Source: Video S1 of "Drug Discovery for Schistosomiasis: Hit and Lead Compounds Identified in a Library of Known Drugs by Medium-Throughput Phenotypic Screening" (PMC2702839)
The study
The authors test a library of 2,160 known drugs, natural products and other compounds on S. mansoni, first on schistosomula (larvae, about 200 × 60 µm, made by mechanically removing the tails of cercariae), then on adult worms in culture, then in infected mice. Worms are scored by eye, by analysts blind to compound identity, for appearance and behaviour relative to control worms in 0.5% DMSO.

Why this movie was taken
It is an example of schistosomula after 7 days in vitro with 1 µM imipramine, a tricyclic psychoactive drug of the dibenzazepine class. A separate movie shows control worms. Single panel, transmitted light, no stain or fluorescent marker; each elongated body is one schistosomulum. Worms in the screen were scored on an inverted microscope with a 10× objective; the set-up for this movie is not stated separately. 159 frames, 320 × 240 pixels; no clock or scale bar, and the frame interval is not given.

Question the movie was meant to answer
What are the posture, shape and movement of schistosomula after 7 days in imipramine, for comparison with control worms?

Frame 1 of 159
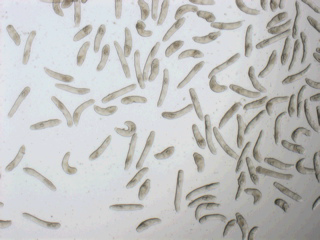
Each body is a whole schistosomulum, the larva that infects the mammalian host: a flatworm with no skeleton, wrapped in a syncytial tegument over circular, longitudinal and diagonal muscle. Circular muscle squeezes the worm long and thin, longitudinal muscle shortens it, and contraction along one side bends it. A small brain and nerve cords drive these muscles; in schistosomes serotonin excites movement and makes larvae hyperactive [PMC3894222], while acetylcholine is largely inhibitory [PMC4055736]. Imipramine blocks monoamine transporters in mammals, and schistosome serotonin neurons carry such a transporter, so it might prolong serotonin signalling, though it could also act on other targets.

After a week the worms keep smooth, continuous outlines and translucent bodies with darker internal patches, probably gut or other dense tissue, so there is no obvious widespread tegument rupture. Many are stretched into slender rods; others are arched, hooked, or short and stout. The control movie opens differently: its worms cover nearly the same area each, but are mostly short, thick crescents and ovals. Among separate worms the length-to-width ratio is about 3.7 here against 2.4 there, so the treated worms are more elongated at this moment. One field of each makes this a small sample, and a still frame cannot say whether muscles are cycling or fixed.

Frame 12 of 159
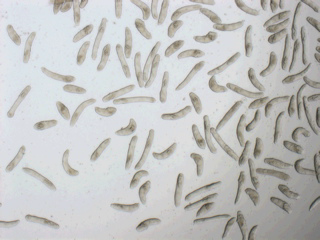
The worms' muscles are actively cycling, so many of the postures in the first frame were moments in ongoing movement rather than fixed deformities. One worm near the sparse edge shortens into a stout oval and then partly lengthens again, while another stretches from a short body into a thin rod. Shortened worms widen and stretched ones narrow, as expected of a nearly constant-volume body in which longitudinal and circular muscles oppose each other. One long worm near the centre holds its length for most of the interval, then shortens abruptly. Bending reverses too: one worm curls into a hook and straightens again, and an arched worm at the lower edge extends nearly straight.

Neighbours do this out of step, so each worm's own neuromuscular system is probably setting its rhythm. Most stay roughly in place, and a few barely change. Imipramine has not paralysed this population. Over the same number of frames the control worms do much less: about 6% of their outline changes against 14% here, and nearly all keep their length within 15%. The treated worms thus look more active, provided the two movies share a frame interval, which is not stated.

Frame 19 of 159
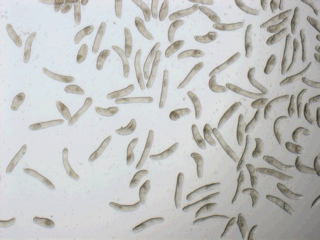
The worms keep cycling between elongation and shortening, and some now show muscle control acting regionally within one body. On the crowded side, a slender worm first bends near one end while the rest stays almost straight, then the curve spreads into a broad arch as the body thickens. Longitudinal muscle on the inner side is probably recruited progressively along the worm, so contraction need not involve the whole body at once. Above it, another worm closes into a C and then reopens into a long, shallow hook, so that bend was reversible.

Timing differs too. A rod near the left edge shortens steadily into an oval while its neighbour lengthens, whereas one slender worm right of centre holds its length and then shortens abruptly. A few hooked worms hold their bend throughout, which could be sustained one-sided tone or simply a pause. Such holds are not peculiar to imipramine: in the control movie about half of the separate worms stay bent and nearly motionless over the same number of frames. Local coordination thus survives in many treated worms.

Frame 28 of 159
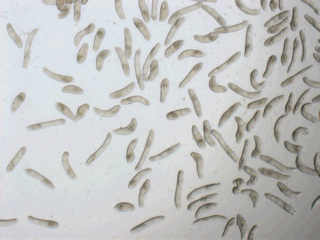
Several worms shorten quickly here while others lengthen slowly. A long, curved worm low in the sparse area stays extended for about half the interval, then collapses to an oval within about two frames, and a central rod shortens and bends late. Brisk longitudinal contraction probably drives this, whereas circular muscle squeezes the body out gradually, as in the stout worm at the lower left that lengthens across the interval. The two shortenings differ: the lower worm keeps one end in place and pulls in the other, as if that end were held, whereas the central rod draws in both ends. Neither gains much ground, because the body does not then extend from a new foothold.

Contraction can also be uneven along a body. In the crowded region, one slender worm shortens into a compact, kinked shape with narrow waists between bulges, and another develops a flared end. Local circular contraction, out of step with the rest of the body, could produce this, though twisting could too. Nearby hooked worms still hold their bends, favouring sustained one-sided tone over a brief pause.

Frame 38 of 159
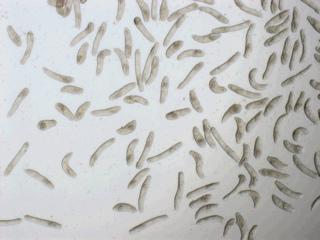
The worms' muscles can form tight bends and release them, so even the most contorted shapes here need not be damage. In the crowded region, one worm goes from rod to thick arch to nearly closed ball, then partly reopens by the end. Longitudinal muscle along one side probably shortens strongly and then relaxes. Lower down, the kinked worm with narrow waists unfolds through an S into a slender body with one end still flared or hooked. Its waists were therefore largely reversible, consistent with local contraction or twisting rather than torn tissue.

Shortening also runs at different speeds: an isolated rod on the sparse side draws in gradually to about half its length, whereas a long worm beside the crowded region shortens by about a quarter within three frames. Longitudinal recruitment probably varies in speed between worms. A nearby oval meanwhile lengthens steadily into a rod. Some hooked worms still do not open, so sustained one-sided tone coexists with active cycling, as it also does, more commonly, in the control worms.

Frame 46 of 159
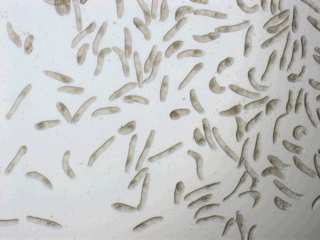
The worms' bending and shortening now combine in single movements, showing that longitudinal muscle often contracts unequally on its two sides. In the crowded region, a straight rod shortens progressively into a thick, bean-shaped body, while the dark worm below goes from teardrop to tight bowl and reopens within a few frames into a tapered shape. Its flank muscle can therefore relax about as fast as it contracts. A slender worm nearby stays extended for most of the interval, then within about two frames gathers one end into a bulb while the other stays thin, probably because contraction was strong in only one region.

Elongation also continues: a curved worm on the sparse side straightens into a rod, and one arm of a V-shaped pair lengthens gradually. Among the hooked worms, one C deep in the crowd curls almost into a ring, while a stout crescent at the crowd's edge barely changes. Some hooks thus remain active while others hold their tone.

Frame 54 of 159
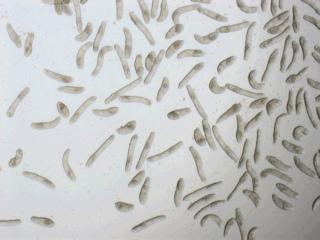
The worms' flank muscles can complete a whole bend-and-recover cycle within this interval. In the middle of the field, one straight rod arches between frames 47 and 49, closes into a tight C by frame 50, then reopens to a nearly straight body by frame 54. Longitudinal muscle on its inner side probably contracts briefly and relaxes, unlike in the stout crescent and the curled worm, which still hold their bends.

Shortening can also be sustained. A long rod nearby collapses to an oval within about two frames and stays short, as does a worm near the lower left edge. These bodies darken as they thicken, probably because light crosses more compacted tissue. Nearby, two worms lengthen into rods, and an upper hooked worm stretches out while keeping its bent end, so elongation need not cancel one-sided tone. Two worms touching in a V low in the field shorten and separate, so they were not attached. Imipramine's contribution remains unresolved.

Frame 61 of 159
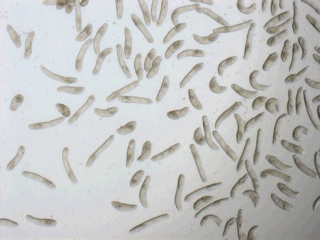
The worms' curling and lengthening muscles can act one after the other on a single bend. In the crowded region, a hooked worm closes into a ring around its neighbour's tip by frames 55-56, then reopens into a wide C with a slender, extended arm. Inner-side longitudinal muscle probably relaxes while circular muscle thins the free arm, leaving some one-sided tone. The neighbour draws its tip out and becomes a stout oval. Touch could have prompted this, but worms with no visible contact also shorten, so it may be coincidence.

Elsewhere longitudinal contraction is graded: a long central rod stays extended to about frame 57, then draws in over the next four frames to about two-thirds of its length, and one near the left edge contracts gradually into an oval. Below it, a kinked worm unfolds into a smooth rod, again showing that a narrow waist need not be damage. A nearby bent worm tightens almost into a ring as the stout crescent holds still, so active and sustained bending persist together.

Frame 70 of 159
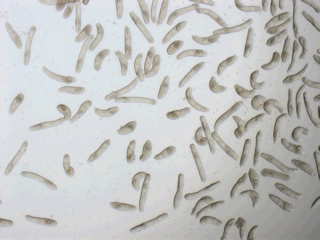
Several worms now lengthen into a curve, so circular muscle is probably extending bodies whose longitudinal muscle keeps more tone on one flank. Near the centre, a stout worm first bends into a C by frame 65, then draws out into a long, shallow arc by frame 70. An oval low in the field and a dark, compact worm on the sparse side likewise extend into hooks. Some bends may therefore arise because the two flanks relax unequally during elongation, rather than from a new one-sided contraction.

Bending still reverses. In the crowded region, a near-ring opens into an arch as its stout neighbour curls almost shut, and the wide C beside them pulls back its slender arm. The stout crescent again barely changes. Shortening is also uneven: a sparse-side rod collapses between frames 65 and 67 and keeps one end bent, while another contracts over more frames. Sustained flank tone like the crescent's is at least as common in the control worms, so it need not be an effect of imipramine.

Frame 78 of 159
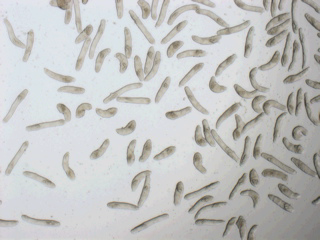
Several worms now go through long extended holds that end in sudden longitudinal contraction. In the middle of the field, an isolated rod changes little until frame 75, then bends and by frame 78 has shrunk to about 60% of its length. A nearby rod lower down, already thickened at one end, collapses to an oval between frames 71 and 73 and stays short, and the rod lying against a crescent draws in from about frame 76 and is clearly shorter by 78. A near-synchronous burst of motor drive to the longitudinal muscle probably ends each hold. The isolated rod's final bend suggests that one flank contracted more strongly.

Lengthening is slower: an oval at the left edge becomes a rod over most of the interval, and a hooked worm in the crowded region opens gradually into a long arc. Contraction can also change mode, as a rod near the left shortens and by frame 73 holds a tight C. The stout crescent still barely changes, so sustained tone persists amid active cycling.

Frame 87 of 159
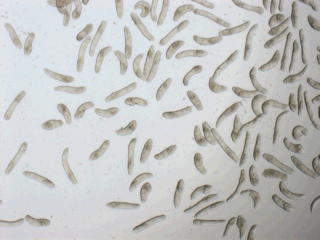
The worms' flank muscles sometimes relax one after the other during lengthening, so a bend can be a passing stage of extension. A kinked worm in the middle of the field lengthens with one end hooked through frames 83-85, then straightens into a slender rod by frame 87. This fits the earlier idea of unequal relaxation: residual tone near one end probably fades last. A kinked worm on the sparse side likewise draws out into a shallow arc.

Longitudinal contraction again runs at two speeds. Two central rods hold their length to frame 79 and are ovals by frame 81, staying short afterward, whereas a rod on the sparse side draws in steadily until it is a stout oval. Lower down, a rod thickens into an arch as the hooked worm beside it extends, so even close neighbours remain out of step. One near-ring in the crowded region holds its curl throughout, as does the stout crescent, even once a lengthening neighbour reaches it. That apparent contact evokes no obvious response, weakening touch as a general trigger.

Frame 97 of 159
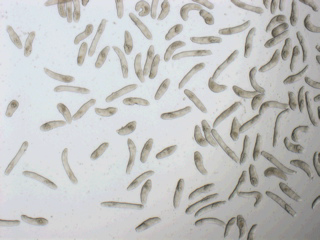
The worms' one-sided muscle tone can last a long time and still let go. In the crowded region, the near-ring that held its curl last interval opens steadily into a wide arch by frame 97, so its curl was sustained contraction rather than a fixed deformity. The stout crescent still barely changes.

Contraction can also stay local. A slender worm nearby gathers one end into a bulb by frame 89 and keeps the other thin and curved to frame 95, then becomes more evenly tapered, so regional longitudinal tone probably persisted and then eased. Its rod-like neighbour stays extended to frame 95 and is an oval by 97, whereas a rod at the left edge shrinks to less than half its length over many frames.

Two short worms near the centre meanwhile lengthen gradually into rods, one losing its hook. Extension and relaxation therefore remain available after a week in imipramine, and long holds are less usual here than in the control movie, where most worms keep one shape for tens of frames.

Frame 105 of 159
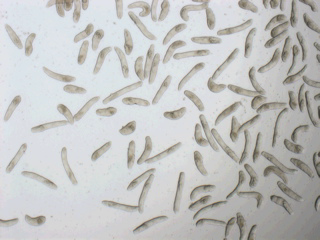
The worms' elongation can be almost as quick as their shortening. Near the centre of the field, an oval extends into a slender rod, gaining about a third of its length between frames 98 and 100 and a little more afterward, and a lower neighbour makes nearly all of its extension between 98 and 101 and then holds it. Circular muscle probably squeezes hard just as longitudinal tone drops. A third worm beside them thins gradually, so rate differs between worms here too.

Shortening is likewise graded: a sparse-side rod contracts to an oval over several frames, and the middle of three parallel worms draws in from about frame 99, becoming a stout, bulging body by 103-104. Near the lower edge, an arched worm tightens into a C by frame 100, holds it for about two frames, then largely reopens by 104, and a ring at the upper edge frees a slender arm. Both muscle sets therefore retain rapid, reversible control after a week in imipramine.

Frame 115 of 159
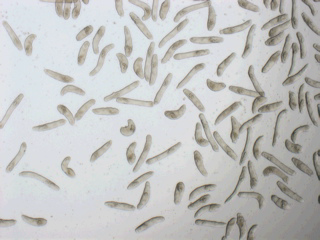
The worms' longitudinal muscle can shorten the whole body first and then pull harder on one flank. On the sparse side, a rod keeps its length to about frame 110, draws in by 113 and is hooked by 115, so even and one-sided contraction are probably recruited in sequence. A worm left of the centre likewise shortens into a crescent by frame 110 and holds it, while its kinked neighbour straightens into a longer rod.

The stout crescent, bent since the first frame, now begins to let go: its inner edge flattens from about frame 108, leaving a half-moon by 115, so even its very long hold was muscle tone rather than a set deformity. Near the lower edge, a shallow arc snaps into a tight hook by frames 107-108, then reopens to a shorter arch by 110. In contrast, a compact central worm folds into a notched C by about frame 109 and stays there; the small knob on its inner edge is probably the ventral sucker. Another worm curls only its tip, which darkens as it probably overlaps the body, then straightens by 115.

Shortening again varies: an isolated lower rod contracts over about four frames, whereas one beside the crowded region draws in within about two.

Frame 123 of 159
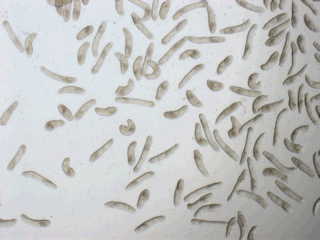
The worms' extended holds now end in different ways, probably depending on how evenly longitudinal muscle is recruited on the two flanks. Near the centre, two neighbouring rods stay long to frame 120 and are ovals by 123, consistent with fairly even contraction. At the edge of the crowded region, a slender worm instead goes from rod to hook between frames 116 and 118, and keeps that curl. A worm farther left shortens and folds in nearly the same frames.

Some bends build more slowly: one of two parallel worms bows progressively into a near-ring by frame 123, and an upper rod shortens and folds from 119 to 122. The two rods shortening together could be coincidence, since neighbours elsewhere remain out of step: one worm above them steadily lengthens into a rod.

Relaxation continues too. A hooked lower worm is nearly straight by frame 118, and a flared worm folds, then partly reopens. The notched C persists, so sustained flank tone again coexists with active cycling.

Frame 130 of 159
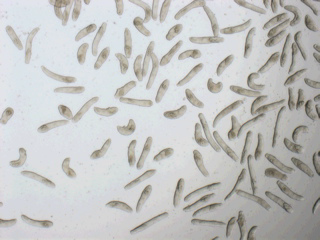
The worms' one-sided muscle tone lets go in several bodies while it builds in others. In the upper middle, the near-ring stays curled to frame 124, opens by 127 and continues into a long, shallow arc by 130, so the inner flank probably relaxes as circular muscle extends the body. The central notched C, closed since about frame 109, begins to open at 125 and is a wide crescent by 130, showing that its tone was prolonged but not fixed. A hook beside the crowded region closes to a ring at 124-125, then reopens wider than before.

Conversely, the stout half-moon worm, which had been a fixed crescent for most of the movie, holds its shape to 128, then notches and folds into a C by 130; its flank muscle can still contract in an already shortened body. A left-hand rod again shortens first, by 127, and hooks afterward, supporting sequential recruitment. Others lengthen straight, including one at the lower edge. Even the longest holds therefore prove reversible.

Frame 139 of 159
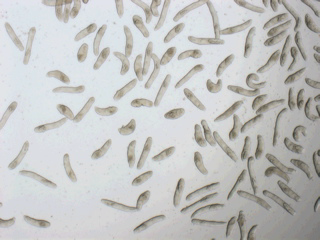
The worms' one-sided tone can relax without the body lengthening, so bending and shortening appear partly separable. Near the centre, a stout crescent loses its bend by about frame 135 and remains a short, straight oval; its flanks have probably equalised while longitudinal tone persists on both. More often the two release together: a pair of hooked worms on the sparse side open and lengthen, one passing through a C and a shallow arc first.

Contraction shows the reverse pairing. One central rod shortens between frames 131 and 133, then folds into a bean by 135, again supporting sequential recruitment, whereas a rod above it simply becomes an oval. A slender worm at the edge of the crowded region stays extended to frame 137 and has collapsed by 139, while an arched sparse-side worm shortens over several frames. An oval at the left edge lengthens late and quickly, between 137 and 139.

The long-held bends are moving too. The former half-moon closes into a complete ring by 133-135 and reopens to a notched crescent by 139, the central notched worm goes on unfolding into a half-moon, and the arch in the crowded region that had once been a near-ring curls up again.

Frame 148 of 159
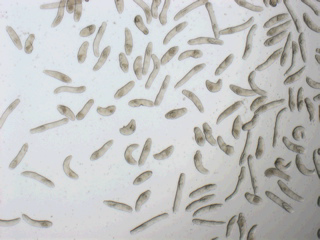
The worms' longitudinal muscle now contracts unevenly along several bodies, so shortening and bending take different forms. In the crowded region, a rod beside an arched worm gathers one end by frame 143 while the other stays thin, then curls into a hook by 145; regional contraction probably comes first and one-sided tone follows. A rod at the crowd's edge likewise draws in by 143 and is stout and bent by 145, while one low in the crowd holds its length to 145 and is an oval by 147. On the sparse side, a rod shortens before kinking.

Bending need not follow much shortening, however: two worms in the lower sparse area bow progressively into crescents. Relaxation continues as an open ring in the crowded region uncurls between 140 and 143 and stays extended, and a short worm draws out gradually into a slender rod. The re-curled worm in the crowd instead tightens to a near-ring, while the former half-moon keeps its notch and the central worm stays a shallow half-moon. Imipramine has not abolished these transitions; they are far more frequent here than in the control movie, where most worms hold one shape.

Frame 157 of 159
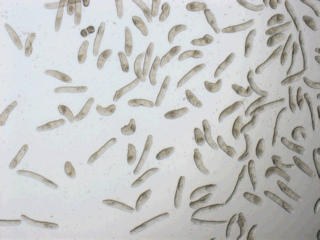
The worms' muscles can also pull a body into a far more compact form than the usual oval. Above the centre, two short worms become small, dark, double-lobed bodies by frame 153. One draws out again from 156 into an ordinary tapered body that keeps only a dark tip, so that state need not be death or lasting damage; the other tightens into two balls joined at a waist. Longitudinal contraction with local circular constriction could produce this, but a worm folding or tipping end-on would also look smaller and darker.

Bends again disappear without elongation: two crescents in the lower sparse area become short, nearly straight ovals by 153, probably as the opposite flank catches up in tone. In the crowded region, one worm stays extended to 155, then is short and folded by 157, whereas another kinks and hooks at 151-153 before drawing out into a slender rod. The near-ring in the crowd and the notched former half-moon hold, while the central worm starts to fold again at 157. Muscle control thus remains varied and largely reversible after a week in imipramine.

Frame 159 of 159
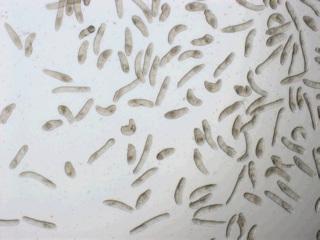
The worms' most extreme contraction now proves reversible and regional. The double-lobed worm stays as two dark balls to frame 158, but by 159 one lobe has drawn out into a paler, tapered half while the other remains compact. Muscle in that half probably relaxed first, so the two ends can hold different tone, although the dark lobe could also be an end folded or tipped toward the viewer.

Flank muscle contracts elsewhere: a short, straight oval near the centre bends into a crescent, the central notched worm folds back into a C, a kinked worm by the crowded region closes into a tight fold, and an upper oval arches into a near-ring. A left-hand rod shortens to an oval over both frames as another above it lengthens, and a slender worm loses its hooked tip. The near-ring in the crowd and the notched former half-moon still hold.

After a week in imipramine, the worms thus end the movie with active, varied muscle control. Set against the control movie, whose worms are mostly short crescents that scarcely move, they look longer and more mobile, not weaker; the unstated frame intervals leave the size of that difference open.

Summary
Each schistosomulum moves by setting muscle layers against one another in a body of nearly constant volume. Circular muscle lengthens and thins it, longitudinal muscle shortens and thickens it, and unequal flank tone bends it. The worms began as a mixture of rods, arches and hooks (frame 1) and were visibly cycling by frame 12, mostly out of step. Speeds varied: some rods held their length and then collapsed within about two frames (71-73, 79-81), others shortened gradually, and some ovals extended quickly (98-101). Fast shortening was about twice as common as fast lengthening. Bends could come and go within one interval (47-54) or last much longer, but the long holds all gave way: the crowded near-ring opened by 97 and curled again by 139; the stout crescent, unchanged for about 105 frames, flattened to a half-moon by 115, closed into a ring at 131-135 and reopened; the central notched worm folded by 109, unfolded from 125 and re-folded at 157-159. Contraction could also be local, giving bulbs, waists and double-lobed bodies (46, 153-159), several of which reversed. Most worms stayed roughly in place, with continuous outlines and no obvious widespread tegument disruption.

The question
With the control movie beside it, the movie gives an answer in kind. Posture: after 7 days in imipramine slender rods, stout ovals, crescents and near-rings coexist, whereas control worms are mostly short, thick crescents and ovals. Among separate worms over the whole movies, the median length-to-width ratio is 3.3 against 2.2, and 36% against 18% exceed four to one. Shape: bodies are intact and cover nearly the same area in both. Movement: a typical treated worm's length swings by about 36% within 30 frames, a control worm's by about 3%, and the control's outlines take about 100 frames to change as much as the treated worms' do in 10. Both sets travel little. The treated worms are therefore longer and appear overactive, not paralysed or dying. The frame intervals are unstated, so the rate difference is firm only if they are similar; each condition is also a single field.

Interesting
First, extra elongation and extra activity occur together. Loss of a serotonin receptor leaves larvae sluggish, rounded and unable to elongate, while added serotonin makes them hyperactive [PMC3894222], and the reuptake inhibitor paroxetine also makes schistosomula hypermotile [PMC7284125]. These treated worms look like the opposite of the receptor loss, so prolonged serotonin signalling is a plausible guess, but nothing in the movie reports the target. Test imipramine in worms lacking the serotonin transporter or receptor, with timed recordings.

Second, long one-sided bends are not a sign of the drug. Worms that stay both bent and still are common in the control (about 37% of 40-frame windows) and rare here (about 1%). Imipramine may instead release a resting curl. I am fairly confident of the direction; measuring curvature and hold time across doses and after washout would test it.

Third, contraction can be confined to one end, as in the bulbed worms (46, 89-95) and the double-lobed worm whose lobes relax at different times (159). This suggests regional motor control; I am moderately sure, since folding or tipping could mimic it. Side-view or confocal imaging with muscle calcium or actin labelling would tell.

Fourth, vigorous cycling yields little travel. Weak grip or an unsuitable surface is likelier than absent muscle drive, but this is a guess; track worms on plastic, gel and skin-like matrix.

